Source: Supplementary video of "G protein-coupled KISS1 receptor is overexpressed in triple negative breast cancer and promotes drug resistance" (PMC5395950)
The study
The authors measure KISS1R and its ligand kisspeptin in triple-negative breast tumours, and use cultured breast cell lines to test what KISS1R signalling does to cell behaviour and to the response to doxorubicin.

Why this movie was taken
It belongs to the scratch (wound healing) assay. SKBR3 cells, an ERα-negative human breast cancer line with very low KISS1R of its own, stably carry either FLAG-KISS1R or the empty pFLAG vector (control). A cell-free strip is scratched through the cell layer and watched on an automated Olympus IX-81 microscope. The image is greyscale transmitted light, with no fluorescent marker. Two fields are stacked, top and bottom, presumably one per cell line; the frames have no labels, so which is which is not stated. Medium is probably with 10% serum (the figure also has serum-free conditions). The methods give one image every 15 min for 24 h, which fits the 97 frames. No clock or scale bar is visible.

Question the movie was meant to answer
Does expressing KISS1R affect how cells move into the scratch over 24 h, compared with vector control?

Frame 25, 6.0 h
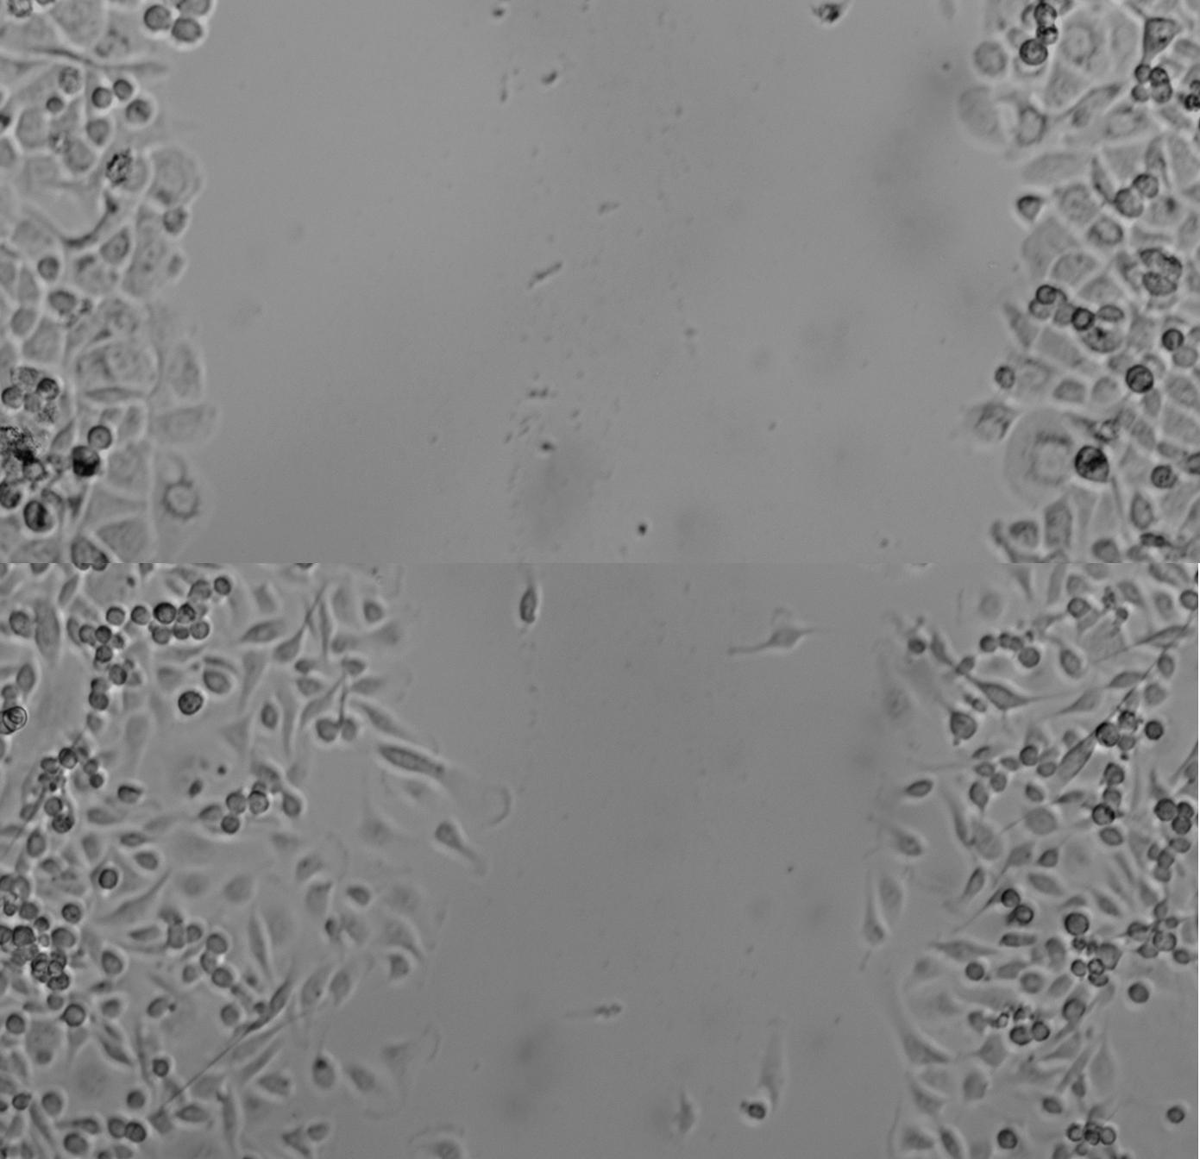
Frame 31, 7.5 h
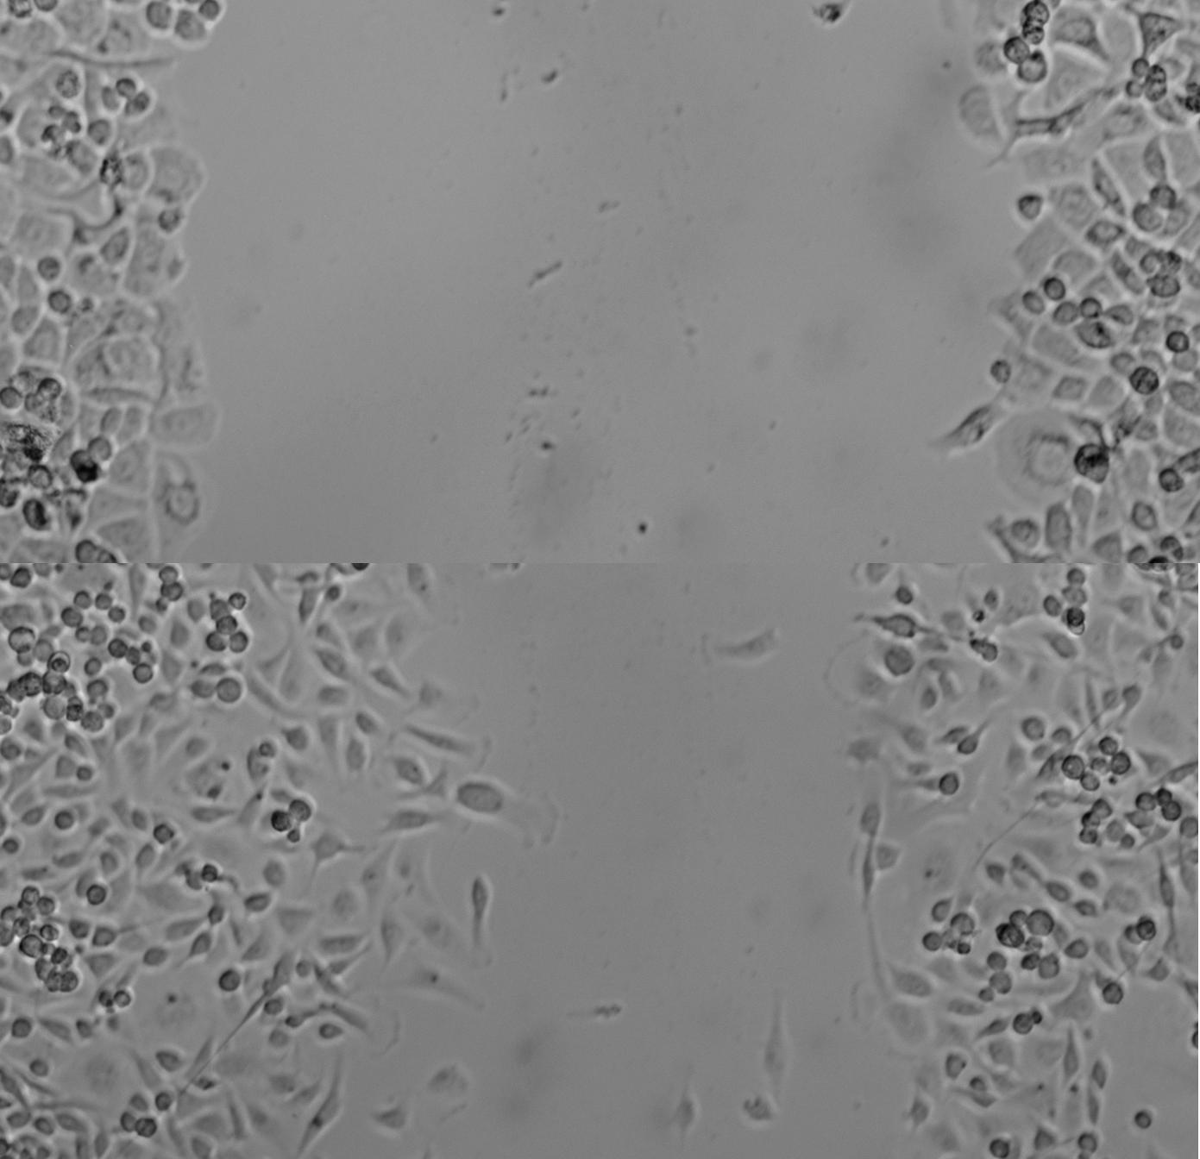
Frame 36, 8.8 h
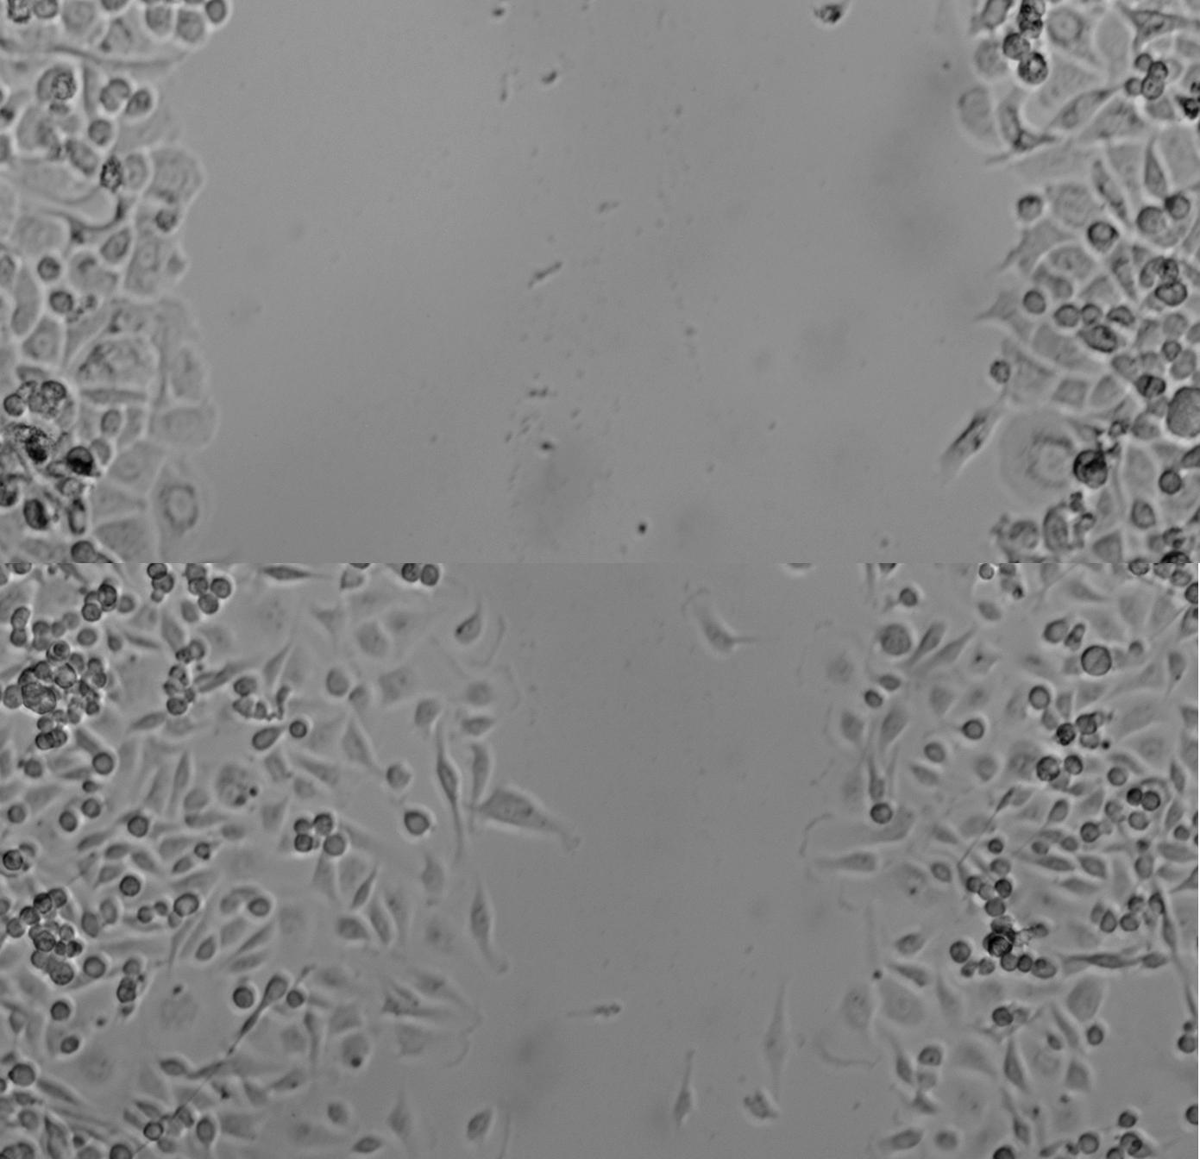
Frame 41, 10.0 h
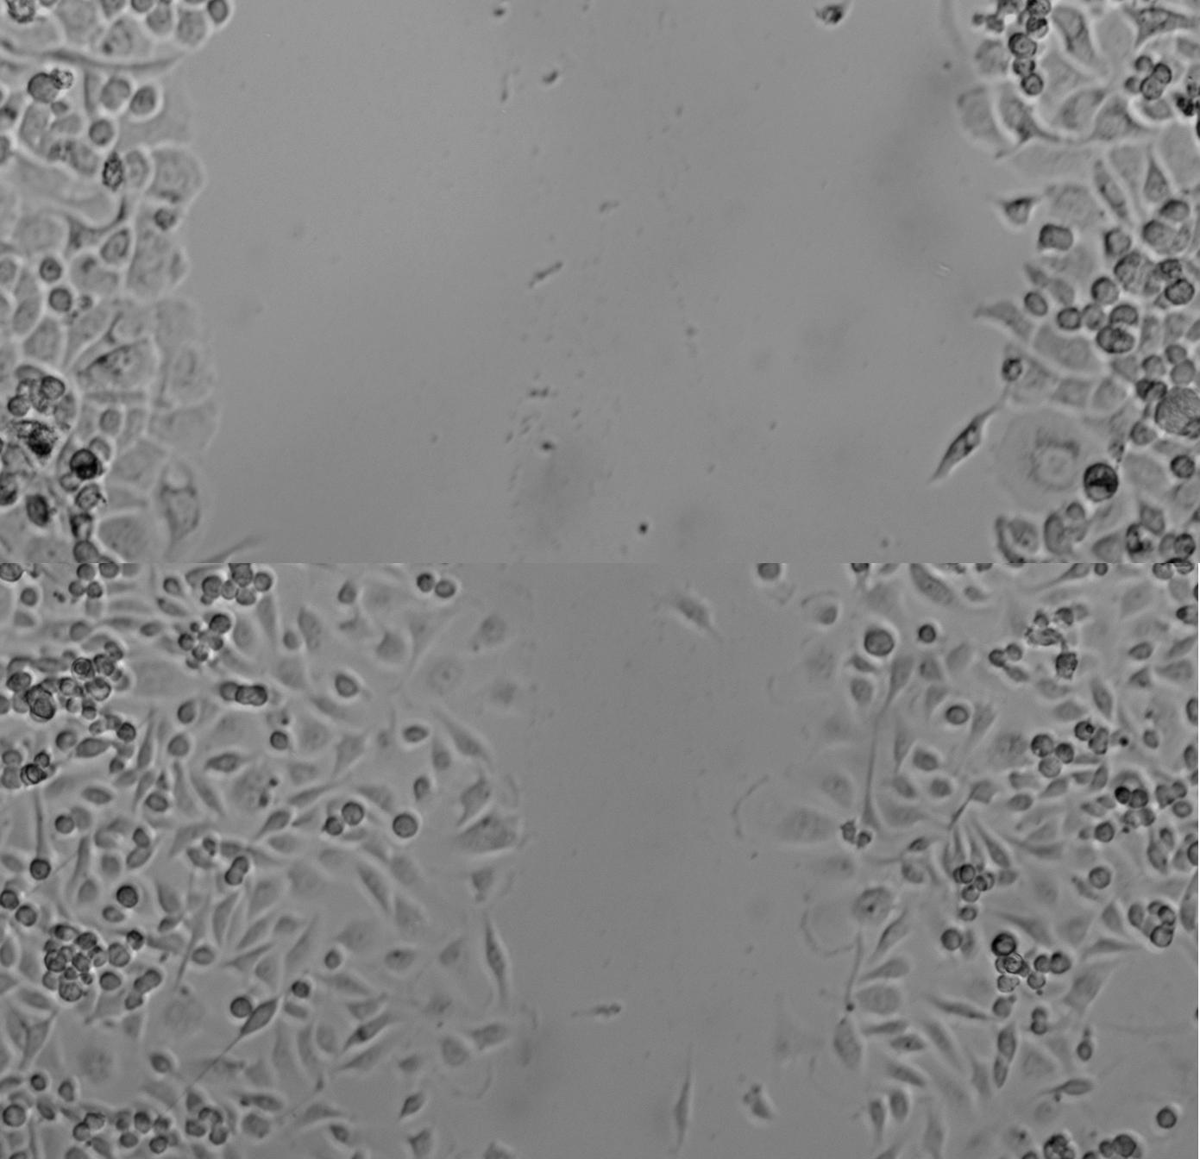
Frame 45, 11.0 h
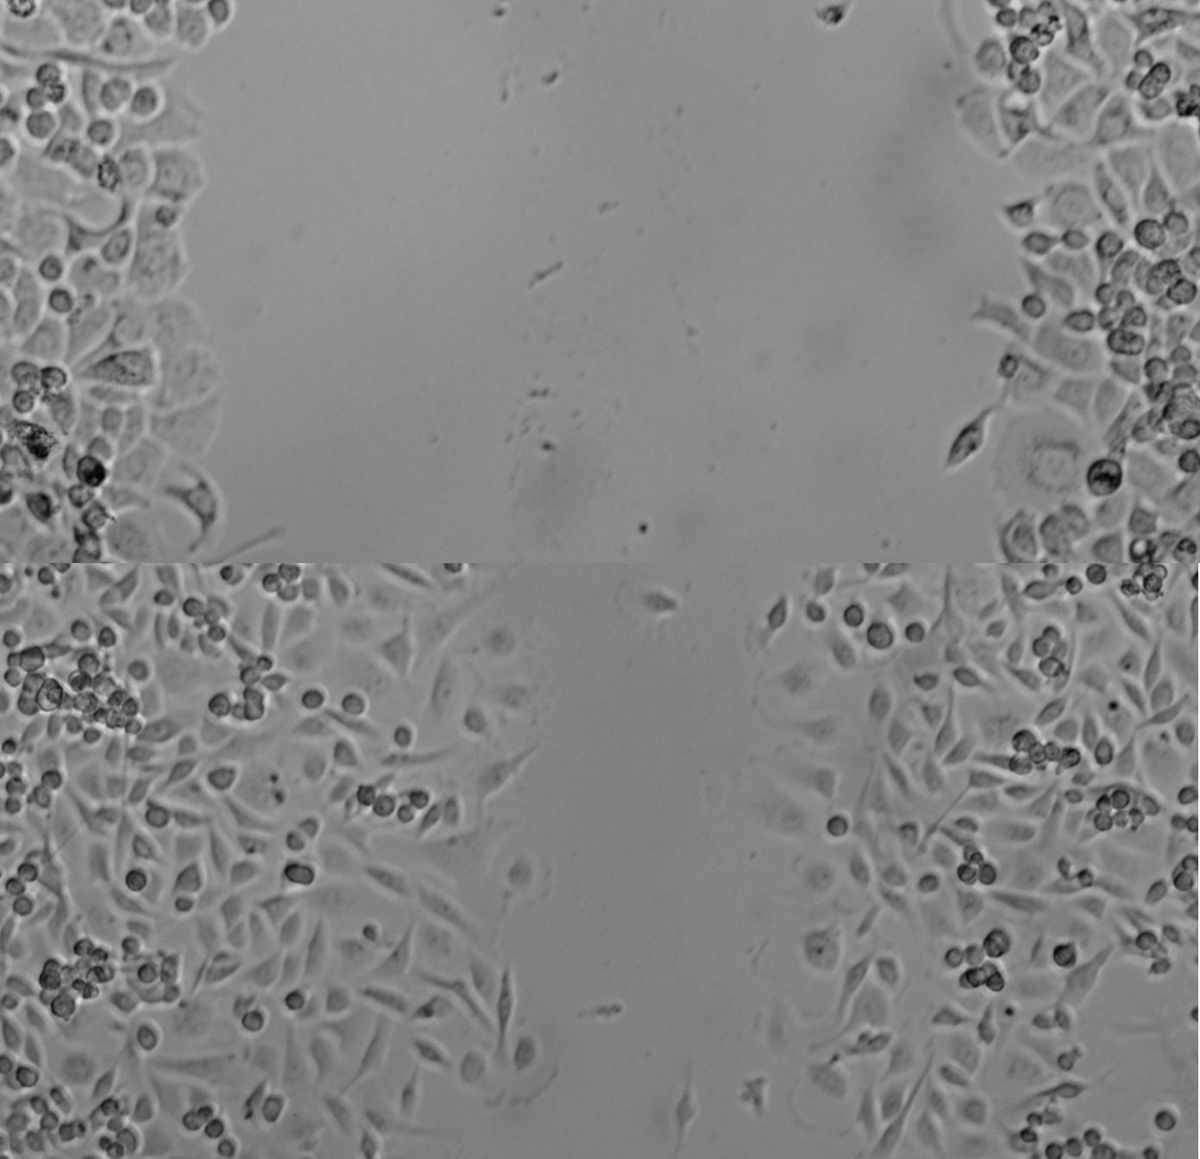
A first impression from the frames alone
Daughter cells may respread much faster in the migrating line than in the static line. Upper-line daughters stay round for a long time. The pair that split by 5.5 h only begins to flatten at about 7.2 h and is flat by 8.8 h. The pair that split by 12.5 h flattens at about 15.5-16.0 h. In the lower line, the cell still round at 19.2 h is two bodies by 19.5 h, with two flat cells in its place by 20.2 h. Respreading after mitosis needs integrin re-engagement and Rac-driven protrusion, the same machinery that crawling uses. A faster adhesion cycle in the lower line could therefore explain both quick respreading and gap closure, and post-mitotic spreading would give an internal readout of the lines' difference that does not depend on the wound. The lower line has only one clear example, so this is a lead and not a result.

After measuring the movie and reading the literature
No sign daughters flatten faster in migrating line
One newly divided pair among the fast-moving cells did flatten within 45 minutes, but when 13 divisions there were timed against 9 among the still cells the typical times matched, and a few of the fast-moving pairs stayed round longest.

The tests this claim most needs, blinded scoring, several fields or clones, and an adhesion reporter, cannot be run: there is one movie with one field per line. The test that could be run, timing more divisions, does not support it.

When a cell divides it rounds up, splits, and its daughters must grip the dish and flatten again. The first reader saw a pair in the migrating field flatten within an hour while pairs in the static field took two to three hours. The supplement legend identifies the static top field as vector control and the migrating bottom field as FLAG-KISS1R.

The quick pair is real: one round cell at frame 78, two at frame 79, two flat cells in place at frame 82, 45 minutes. The control pairs are real too, but the one dividing at 12.5 h is flattening by 14.25-14.75 h, and a second division at 14.0 h just above may have been merged with it.

A disc detector plus reading by eye gave 9 control and 13 KISS1R divisions. The first daughter flattened after 4-8 frames in controls; in the KISS1R field after 3-9 frames, with 4 of 13 pairs still round when lost or last seen. Medians are 7 and 7 frames (p=0.45), and dropping ambiguous pairs leaves no difference (p=0.73-0.90). One KISS1R pair kept its first daughter round for 2.25 h and the sister for at least 3.75 h; another kept both daughters round for 3.75 h. Two of 13 pairs clearly, three probably, outlast every control first daughter.

Some numbers lean the other way. Quick first daughters (5 frames or fewer) were 5 of 13 v 1 of 9, and a subset chosen to favour the claim gives medians 7 v 5 (p=0.17). Simulated power was 82% for a two-fold effect but only 37% for 1.5-fold. A modest acceleration is therefore not excluded. Slow second daughters occur in controls as well. Scoring was by eye and unblinded, and identities are lost in clumps.

The contrast is best explained as one quick example taken from a broad distribution (inference). No mechanism is tested here. Ras-ERK activation does speed respreading in MCF10A (PMC7614879, opened), so the idea is reasonable, but it is not shown for KISS1R. The source paper reports only closure and growth. Nothing new is established.

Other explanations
(1) Real but modest KISS1R acceleration (about 10%): for, 5 of 13 v 1 of 9 quick pairs, the favourable subset and known Ras-ERK biology; against, no full-sample test supports it (p=0.41-0.90) and slow pairs in open space. (2) Local space or crowding sets the time, not the line (may contribute, not tested): for, the quick pair is at the sparse meeting point; against, the slow frame-80 and frame-81 pairs also sit in sparse areas. (3) Flat pair are neighbours (about 2%): against, full-rate zoom. (4) A slow subset exists in the lower line, or its spread is wider (about 10%, may overlap with the main explanation): for, 2-3 of 13 pairs; against, few, possibly damaged or poorly attached cells (the frame-80 pair blebs and carries a dark fragment). (5) Different cell size and contrast in the two fields could shift calls by a frame or so; not tested.

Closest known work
PMC7614879 (opened, passages): inducible HRas-V12 in MCF10A, through Ras-ERK, speeds post-mitotic respreading, with larger area within 10 min of anaphase. Same: human breast epithelial line, bright-field timing of respreading, and raised p-ERK in the KISS1R line (Fig. 2C). Differs: Ras not KISS1R; effect within minutes; here 15 min sampling and no difference. PMC5395950 (source, opened): migration only. Not opened, abstracts only: PMC10104879 (integrins in mitosis), PMC9368979 (kisspeptin and migration in ER-negative lines). No paper on KISS1R and post-mitotic respreading appeared in the searches. Left as new: nothing established; only an untested question about KISS1R.

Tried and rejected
Shifted blob detector (a check gave no output): swamped by moving clumps, ranked a candidate near the known frame-79 division 2316th. Radial-edge disc detector (a check gave no output; checks worked) recovered the known frame-22 and frame-79 divisions; some further divisions were added by eye. Lower-ranked candidates (a check crashed) added few. Nearest-neighbour daughter tracking lost or swapped daughters in crowded lower regions, so times were read by eye. Non-divisions (e.g. lower frame 29) and ambiguous ones (upper frame 66; lower frame 64, frame 18, frame 7, and frame 81 at x787,y695) were excluded. First-draft error corrected: the frame-79 and frame-80 lower pairs at x~330-357 had been treated as one. Tests that could not be run: blinded scoring, replicate fields or clones, membrane or paxillin reporter.

